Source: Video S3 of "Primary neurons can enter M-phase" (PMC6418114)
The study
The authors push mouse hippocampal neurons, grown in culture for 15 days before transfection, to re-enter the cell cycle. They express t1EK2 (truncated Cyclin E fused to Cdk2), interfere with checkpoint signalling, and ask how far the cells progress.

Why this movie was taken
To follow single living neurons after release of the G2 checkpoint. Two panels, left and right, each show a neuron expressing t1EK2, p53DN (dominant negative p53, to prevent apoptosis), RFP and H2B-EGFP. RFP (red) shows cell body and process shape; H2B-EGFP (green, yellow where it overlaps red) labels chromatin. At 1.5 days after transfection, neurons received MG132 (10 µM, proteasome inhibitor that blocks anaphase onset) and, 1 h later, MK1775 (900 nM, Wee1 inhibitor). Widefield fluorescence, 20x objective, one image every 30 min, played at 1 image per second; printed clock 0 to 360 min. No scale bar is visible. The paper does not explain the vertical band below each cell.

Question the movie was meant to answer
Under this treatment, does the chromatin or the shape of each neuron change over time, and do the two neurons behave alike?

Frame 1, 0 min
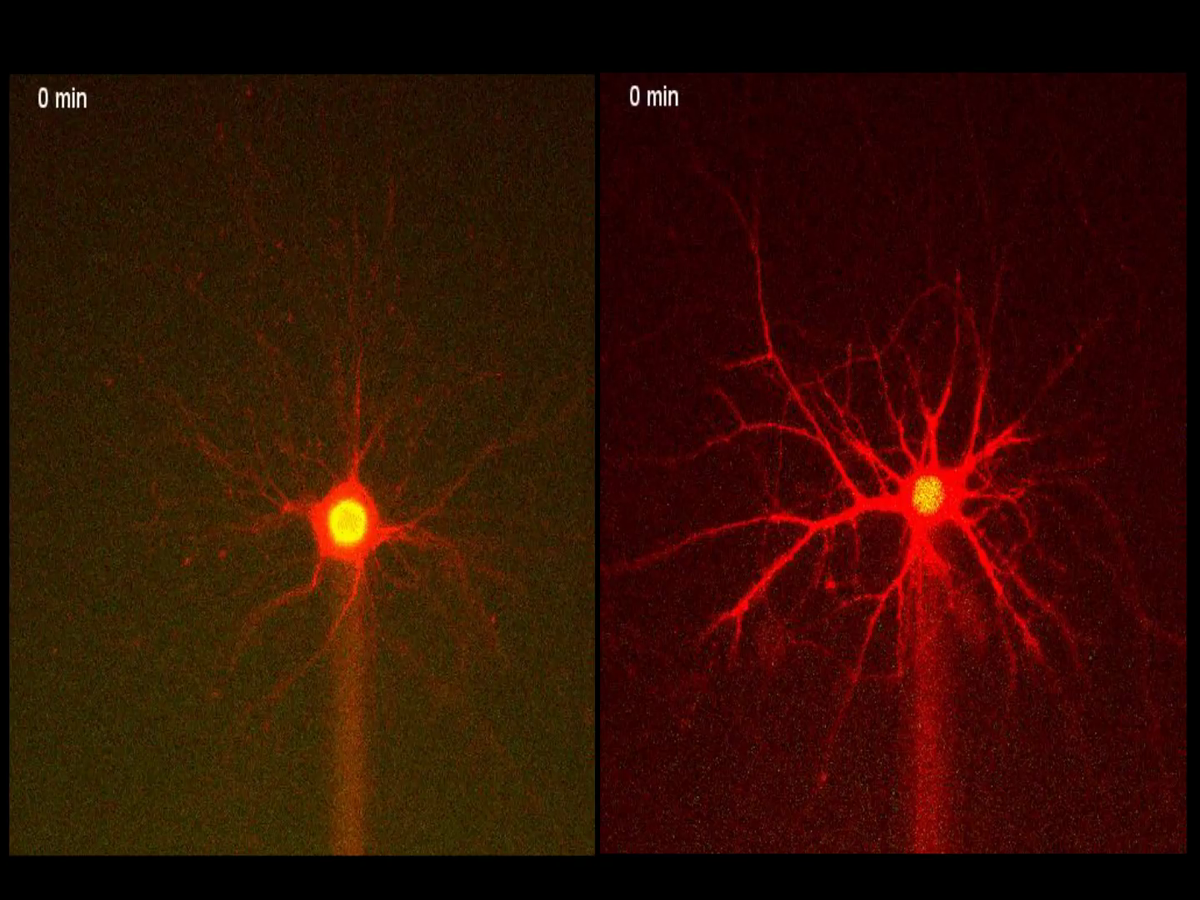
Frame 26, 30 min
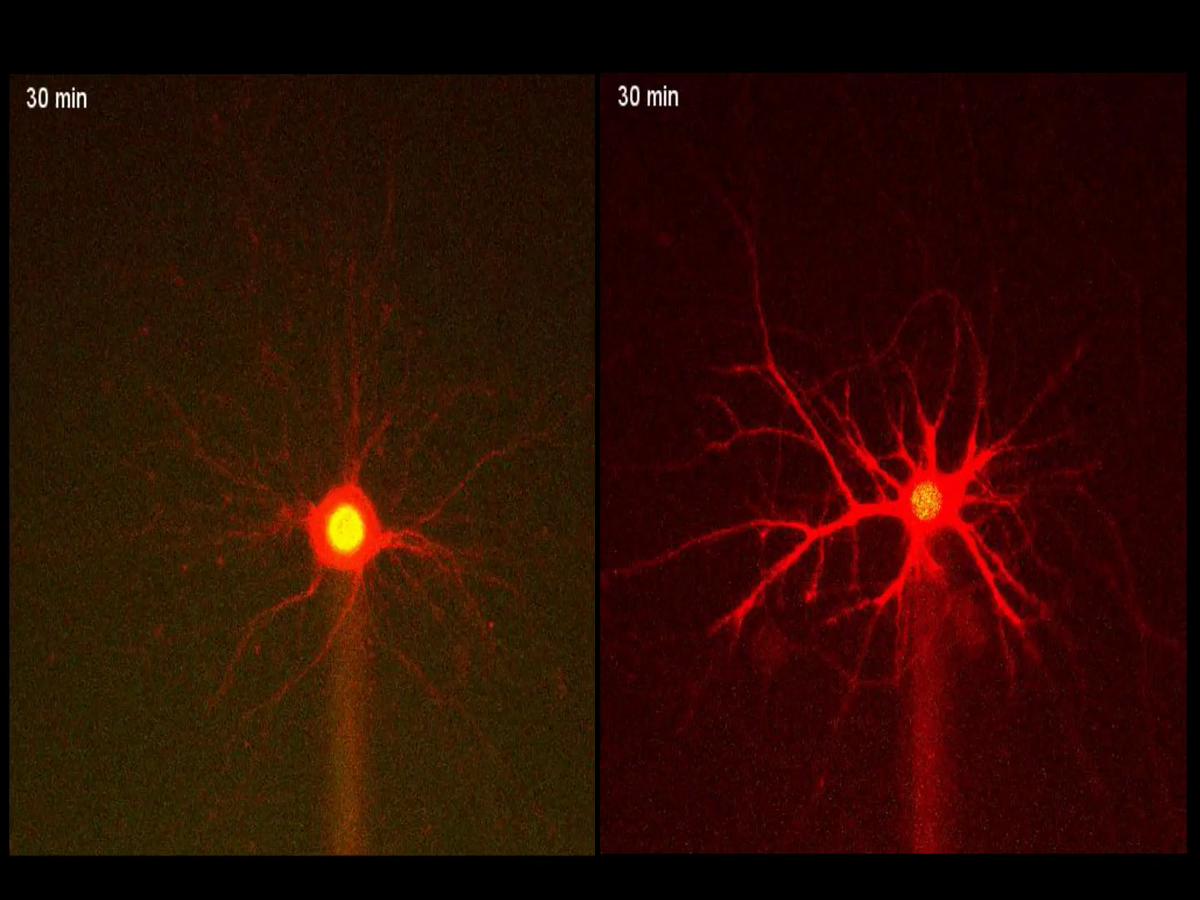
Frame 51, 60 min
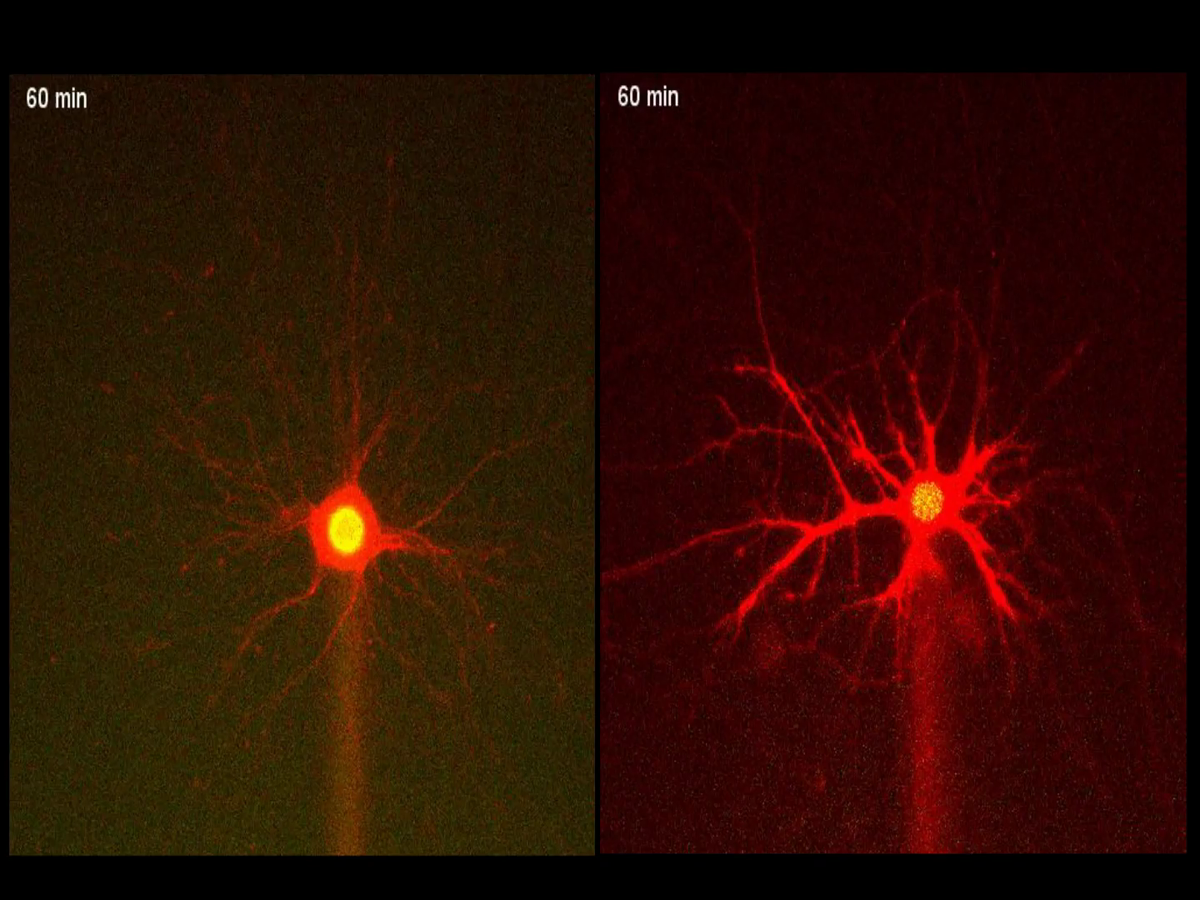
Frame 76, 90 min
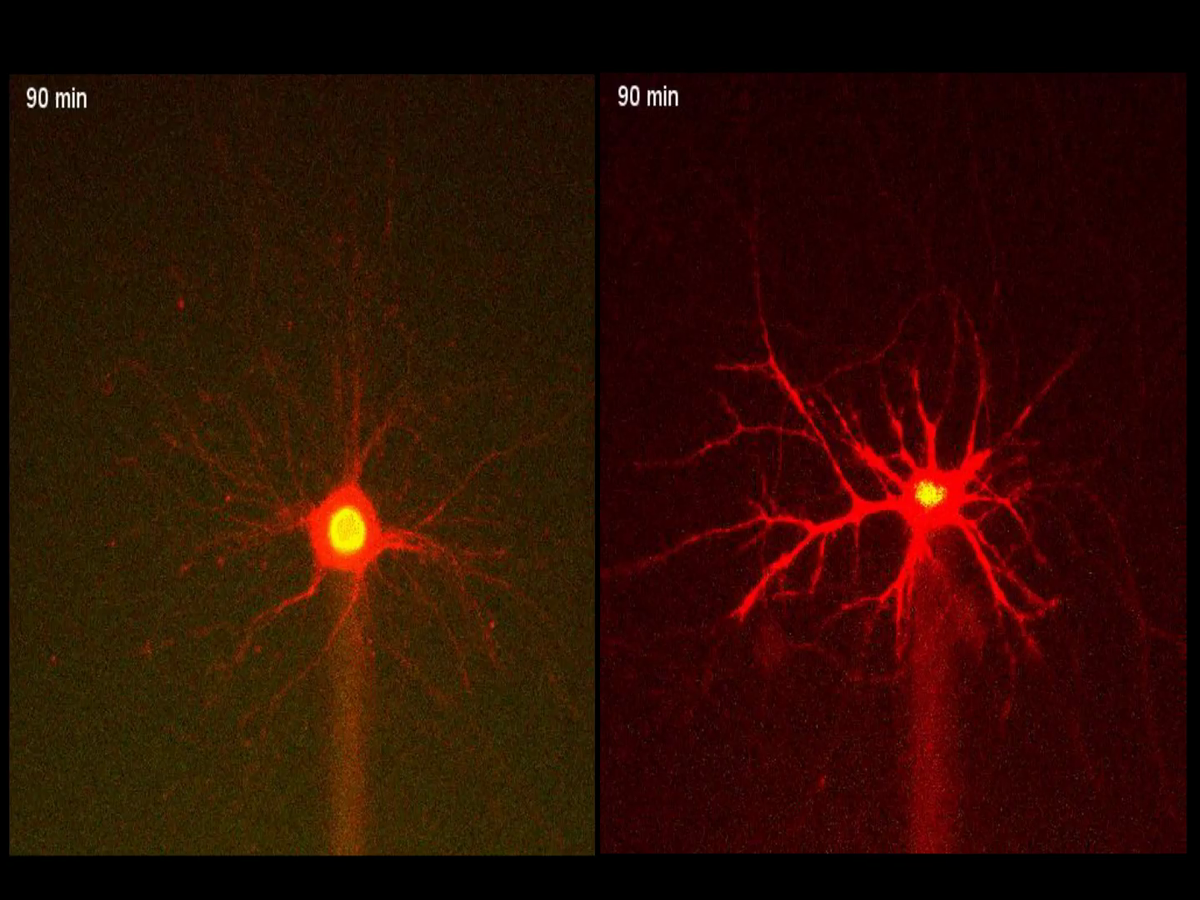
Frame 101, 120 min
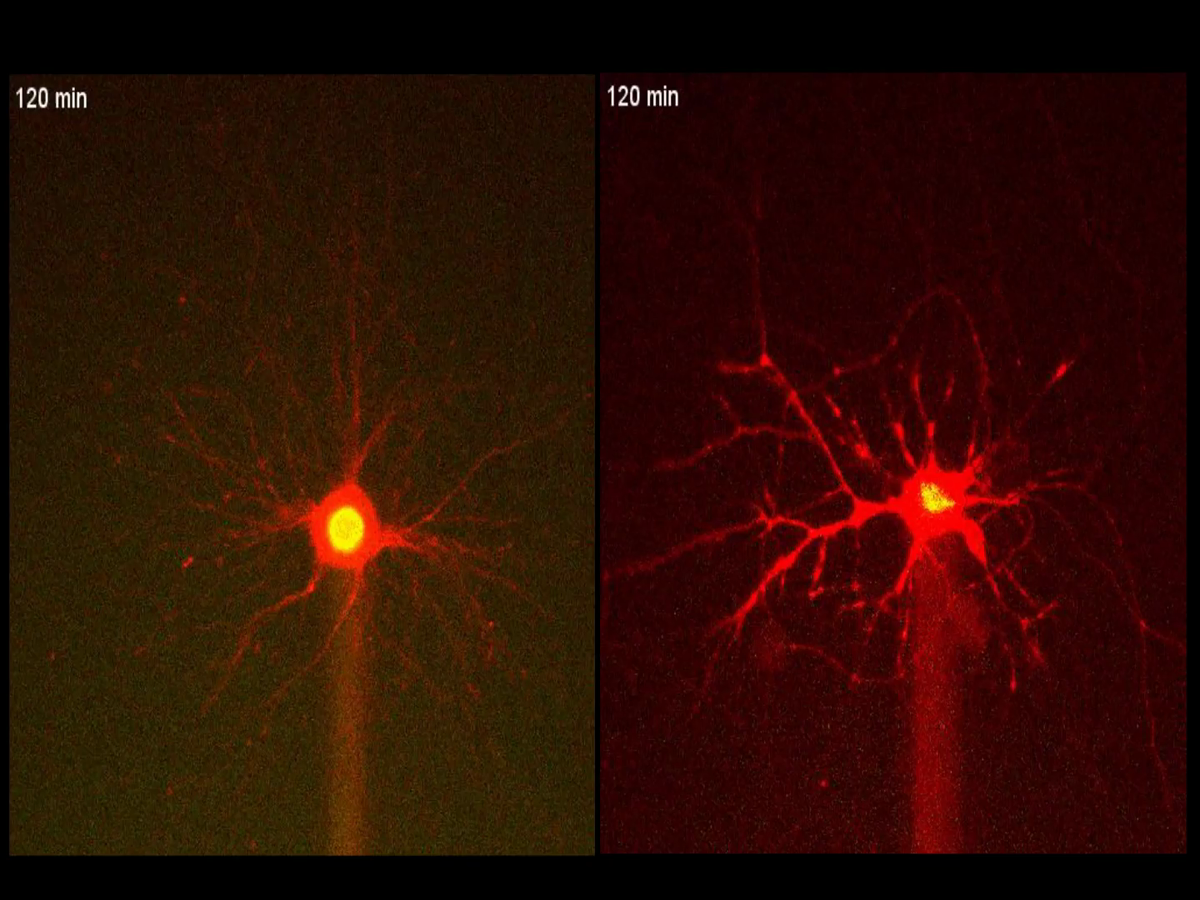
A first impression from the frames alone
The cytoplasm redistributes before the chromatin visibly condenses. Seen: at 30-60 min the dendrite bases thicken and the arms farther out fade, while H2B-EGFP still fills a round nucleus. The condensed clump appears only at 90 min. Established: in dividing cells Cdk1-cyclin B is activated first in the cytoplasm, mainly at centrosomes, and interphase microtubules become less stable around prophase. Inference: freed Cdk1 may act on the dendritic cytoskeleton before its nuclear effect reaches threshold, so a neuron's arbor could report the G2/M transition earlier than its chromatin. Alternatives are a direct MG132 effect, a focus change at 30-60 min (some lower branches look clear again at 90 min), and early chromatin changes hidden at 20x.

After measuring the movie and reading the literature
Neuron branches pull in before chromosomes visibly condense
In 3 of 4 filmed neurons that entered division from a normal-looking nucleus, outer branches lost signal toward the cell body at least one frame before their DNA looked condensed, while neither of 2 interphase neurons showed the same pattern; the cause was not tested.

A neuron entering division must do something with its dendrites. The first reader proposed that, in the right-hand neuron of Video S3, cytoplasm moves before chromatin condenses. The decisive tests (z-stacks, a Cdk1 or tubulin readout, drug-only neurons) cannot be run on these files, so cause is untested.

The order itself is visible. Between 0 and 60 min signal moved inward in 6 of 7 traced dendrites, for example lower-right 1.28 near against 0.80 far. The nucleus stayed round (888 to 946 px) and shrank to 531 px only at 90 min. The support has limits. Only 3 of 7 dendrites combined a fuller base with a clearly emptier arm. Whole-arbor sums did not separate this cell from the interphase neuron beside it (near 1.07 against up to 1.09), sector counts overlapped, and both panels defocused slightly at 30-60 min. The left cell was not traced in the same way.

Other movies give 2 of 3. In S5, under caffeine, the far arbor fell to about half by 180 min while near stayed at 1.06-1.09; the nucleus stayed round until 225 min and condensed at 270 min. Measured from where it departs from control S4, the lead is at least 135 min. In S6 branch tips emptied at 60 min, before condensation at 90 min, though most bases did not swell. S8 showed no lead. S7 began condensed. In all, 3 of 4 neurons that entered M-phase from an uncondensed nucleus show early distal loss, 2 of 4 with base swelling; 0 of 2 interphase neurons do.

I favour a pre-mitotic withdrawal of dendrites (about 55%, inferred). Hidden prophase could explain S3 and S6. Degeneration remains possible: S5 later dies and S3 right ends beaded.

Freed Cdk1 is not the default mechanism. Cytoplasmic Cdk1 activity rises about 20 min before envelope permeabilisation in cultured cells, and adhesions are dismantled hours before mitosis through Cdk1 inhibition, with MK1775 having the opposite effect in G2.

The source paper says condensation was 'usually accompanied by' dendritic RFP loss, perhaps retraction 'coordinated with M-phase entry'. It gives no order in the passages read; Fig. 4 has no time course. The supplementary figure images were not opened. What is left as new is the order alone, in few cells. Retraction before mitosis is established elsewhere.

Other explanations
1. Hidden early prophase at 20x (about 50% that it contributes in S3 right and S6; can coexist with the best account). One 30 min gap could hide it. Against for S5: at least 135 min with flat nuclear texture.
2. Early degeneration (about 20%): S5 is captioned as dying, S3 right ends beaded. Against: S4 beads at 135 min with near falling to 0.81 and no earlier base gain; one cell only.
3. Drug effect without mitosis (about 15%): the captions list no MG132 for S5 or S6, so MG132 is not needed; caffeine or monastrol release is not excluded. S3 left and S4 had the same drugs as their counterparts, one cell each.
4. Focus, drift or scaling as the main cause (about 10% in S3 right): shared defocus is real and whole-arbor sums overlap the control. Against: opposite changes at bases and tips of the same dendrites.

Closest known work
Nearest opened: PMC6122981. Adhesion area falls in G2, with disassembly several hours before mitosis. Same: preparation of cell shape precedes mitosis. Differs: HeLa work, no dendrites; caused by inhibitory phosphorylation of CDK1, and MK1775 increased adhesion in G2, which argues against freed Cdk1 as the default.
PMC5778756 (opened): peripheral microtubules fall 33 +/- 17% over 14 min before envelope permeabilisation; cytoplasmic Cdk1-cyclin B activity rises about 20 min before. Same order, shorter lead, HeLa.
PMC8014196 (review, opened): adhesion loss and margin retraction in G2 and prophase.
PMC9106588, PMC3763371 (abstracts only): Cdk1-kindlin adhesion loss; Ect2 rounding from prophase.
PMC6418114 (source, opened): dendritic signal loss with condensation.
Left as new: only the order, dendrites before visible chromatin condensation, in 3 of 4 neurons. Seven title-and-abstract searches found no such timing in neurons.

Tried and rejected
Whole-arbor rings and sector counts as proof: rejected, they overlap the controls. Thresholded areas: mixed, some against the reading. MG132 as necessary: rejected by S5 and S6. S7: already condensed at the start. S8: no lead; at 30, 60, 90 min far halves are lower 1.18, 1.20, 0.90, left 1.13, 1.09, 1.33, right 1.14, 1.14, 0.85, and condensation shows at 90 min (unregistered). S8 right near rose 1.14, 1.35, 1.78, probably soma spread or drift (inference). S4 main-panel nuclear area in a check shrinks, unlike its inset; inset used. Not done: registration of S6 and S8, blinded tracing, per-dendrite tracing of S3 left, S4 and S5. Checks failed.

